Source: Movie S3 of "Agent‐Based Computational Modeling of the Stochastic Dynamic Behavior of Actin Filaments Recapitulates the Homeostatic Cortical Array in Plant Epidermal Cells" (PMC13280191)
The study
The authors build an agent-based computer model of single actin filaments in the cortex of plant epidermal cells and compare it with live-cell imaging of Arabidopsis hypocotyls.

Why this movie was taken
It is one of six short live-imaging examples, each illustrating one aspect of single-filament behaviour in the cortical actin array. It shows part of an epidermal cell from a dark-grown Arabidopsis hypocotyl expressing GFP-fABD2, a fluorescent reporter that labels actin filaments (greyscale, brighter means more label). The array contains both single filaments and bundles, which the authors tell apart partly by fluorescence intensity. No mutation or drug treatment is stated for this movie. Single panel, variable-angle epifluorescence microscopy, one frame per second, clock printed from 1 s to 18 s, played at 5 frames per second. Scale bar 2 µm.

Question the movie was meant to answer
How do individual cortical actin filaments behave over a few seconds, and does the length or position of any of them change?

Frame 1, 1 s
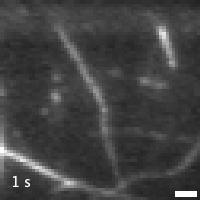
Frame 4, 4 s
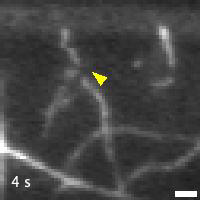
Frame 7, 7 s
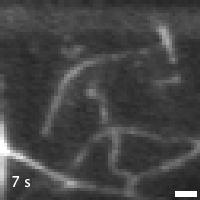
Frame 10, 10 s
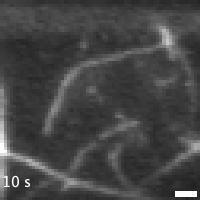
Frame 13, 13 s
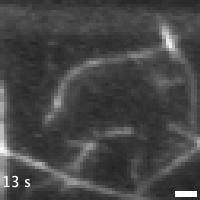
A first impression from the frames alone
The long filament opens where and when the new filament's leading end arrives. Seen: the long filament is continuous at 3 s. At 4 s the patchy leading signal of the new filament reaches its side, and the kink and gap appear right there in the same second. By 5 s the upper piece falls from about 3 µm to a small patch beside the new filament's elbow. Inference: contact could trigger severing or displace a weakened filament, or actin from the upper piece could be captured into the new filament. The notes treat growth and breakage as separate events. A coincidence, or bending out of the illuminated layer, remains possible in one example.

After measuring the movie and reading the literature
Actin filaments break as new ones reach them
In two of six live movies of plant cells, an older actin filament lost a piece in the same second that a growing neighbour reached it, but the break in one of them was already dimming and lies among many other breaks, so cause cannot be told from coincidence.

The question is whether a growing actin filament breaks an older one when it meets it. No clip here can test that: it needs break rates at many contacts against uncontacted segments, at faster sampling. What can be said is about timing.

In the main movie the older filament is unbroken at 3 s and open by about 1.35 µm at 4 s, beside the newcomer's leading patch. The same gap shows in Movie S6, which is the same recording mirrored (r = 0.997), with arrows elsewhere. The upper piece then shrinks from about 3.5 to 0.9 µm by 6 s.

A check of Movie S2, a separate recording, found a similar event that I had first missed. A newcomer comes close to an arched filament between frames 18 and 19, and about 3 µm of the arch's limb vanishes in that second without clear prior dimming. The stub ends roughly 1 µm from the meeting point. Of four contacts examined in the two recordings, two had prompt loss nearby. The other two, a thin crossing filament and a bright bundle, did not, although the filament near the thin crossing dimmed some 4-5 s later. These were chosen by eye.

Several results speak against cause. In the main movie the break site was already the dimmest part of the upper filament at 3 s, about half the mean, while the obvious tip was 3.4 µm away. The 2 s dip is not unusual, and the 3 s dip only slightly exceeds dips in an intact filament. At 4 s the tip patch was still 0.66 µm from the gap centre, and another break opened 2.6 µm away. The filament carries seven arrowed breaks within 11 s, so a 3 s coincidence in one micrometre has about a 21% chance, against 2-4% at the array-wide rate. A faint haze ahead of the tip could hide an earlier contact.

I favour ordinary serial severing (60%), with contact-promoted severing at about 25% and pieces leaving the illuminated layer at about 12% (inference). Capture is not supported: the newcomer gains 1.6-1.7 times what the old piece loses.

The source paper shows the main-movie break as its severing example (Figure 1F) but the passages read do not mention contact. The S2 event falls after the times in Figure 1B. Related known effects are better severing of bent filaments, myosin-driven breakage and katanin cutting at microtubule crossovers.

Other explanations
(a) Contact promotes severing or completes it at a weakened site: about 25%. For: 2 of 4 contacts examined, in two recordings, with a piece lost within 1 s. Against: S3 site already dim while the visible tip is 3.4 µm away; gap 1.35 µm wide with the tip patch 0.66 µm short; S2 stub ends roughly 1 µm from the meeting point; 2 of 4 contacts without a prompt break. A faint static haze ahead of the S3 tip (strip 69, 63, 65 against 56, 56, 54 at frames 1-3) could hide an out-of-layer contact, but does not grow.

(b) The missing pieces bend out of the illuminated layer, perhaps by a shared movement that also brings the newcomer into view: about 12%. For: several µm vanish in 1 s in both cases, and this would explain the timing in both. Against: in S3 the ends curl and shorten and fragments persist; the authors score it as severing.

(c) Capture of old actin by the newcomer: about 3%. In S3 the upper piece loses 10.6k units over frames 4-5 and the newcomer gains 17.9k (S6: 9.1k and 14.6k). The gain is 1.6-1.7 times the loss, so capture cannot explain all of it, and a binding reporter cannot trace material.

(d) Arrow or compression artefact: excluded for the S3 gap.

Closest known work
Nearest opened: PMC13280191 (source), which reports the S3/S6 break as severing. What is left as new is only the timing beside an arriving filament, in 2 events.
PMC3426786 (opened): review; hypocotyl single filaments grow fast, buckle and are lost by prolific severing. Same behaviour, no contact link in the passages read.
PMC10111394 (opened): review; cofilin severs bent regions better, and it cites Wioland 2019 on cross-linked filaments severing faster under torsion, a possible mechanism. Wioland 2019 itself could not be opened.
PMC3545444 (opened): myosin filaments buckle and break actin in vitro; different cause.
PMC10095862 (opened): katanin severs plant microtubules at crossovers; same idea, different polymer.
Staiger 2009 was not available under the id tried. Searches found no report of a growing actin tip triggering a break; they cover only titles and abstracts of open papers.

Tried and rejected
My first draft called S2 ambiguous, with loss only at 82-83 s, and counted no repeats. Frame-by-frame measurement overturned that. It also claimed two seconds of prior dimming; only the frame 3 dip is distinguishable. S6 to S3 without mirroring: r about 0.31. Template match without rotation failed. Arrow positions as break positions: rejected, because the arrows stand off from the features and the vertex chosen may be the wrong one, so the seven arrowed sites were counted but not mapped. Row peaks near y 74-86 in S3 frame 4 and bundle rows y 52-60 at frame 6 are arrow pixels.

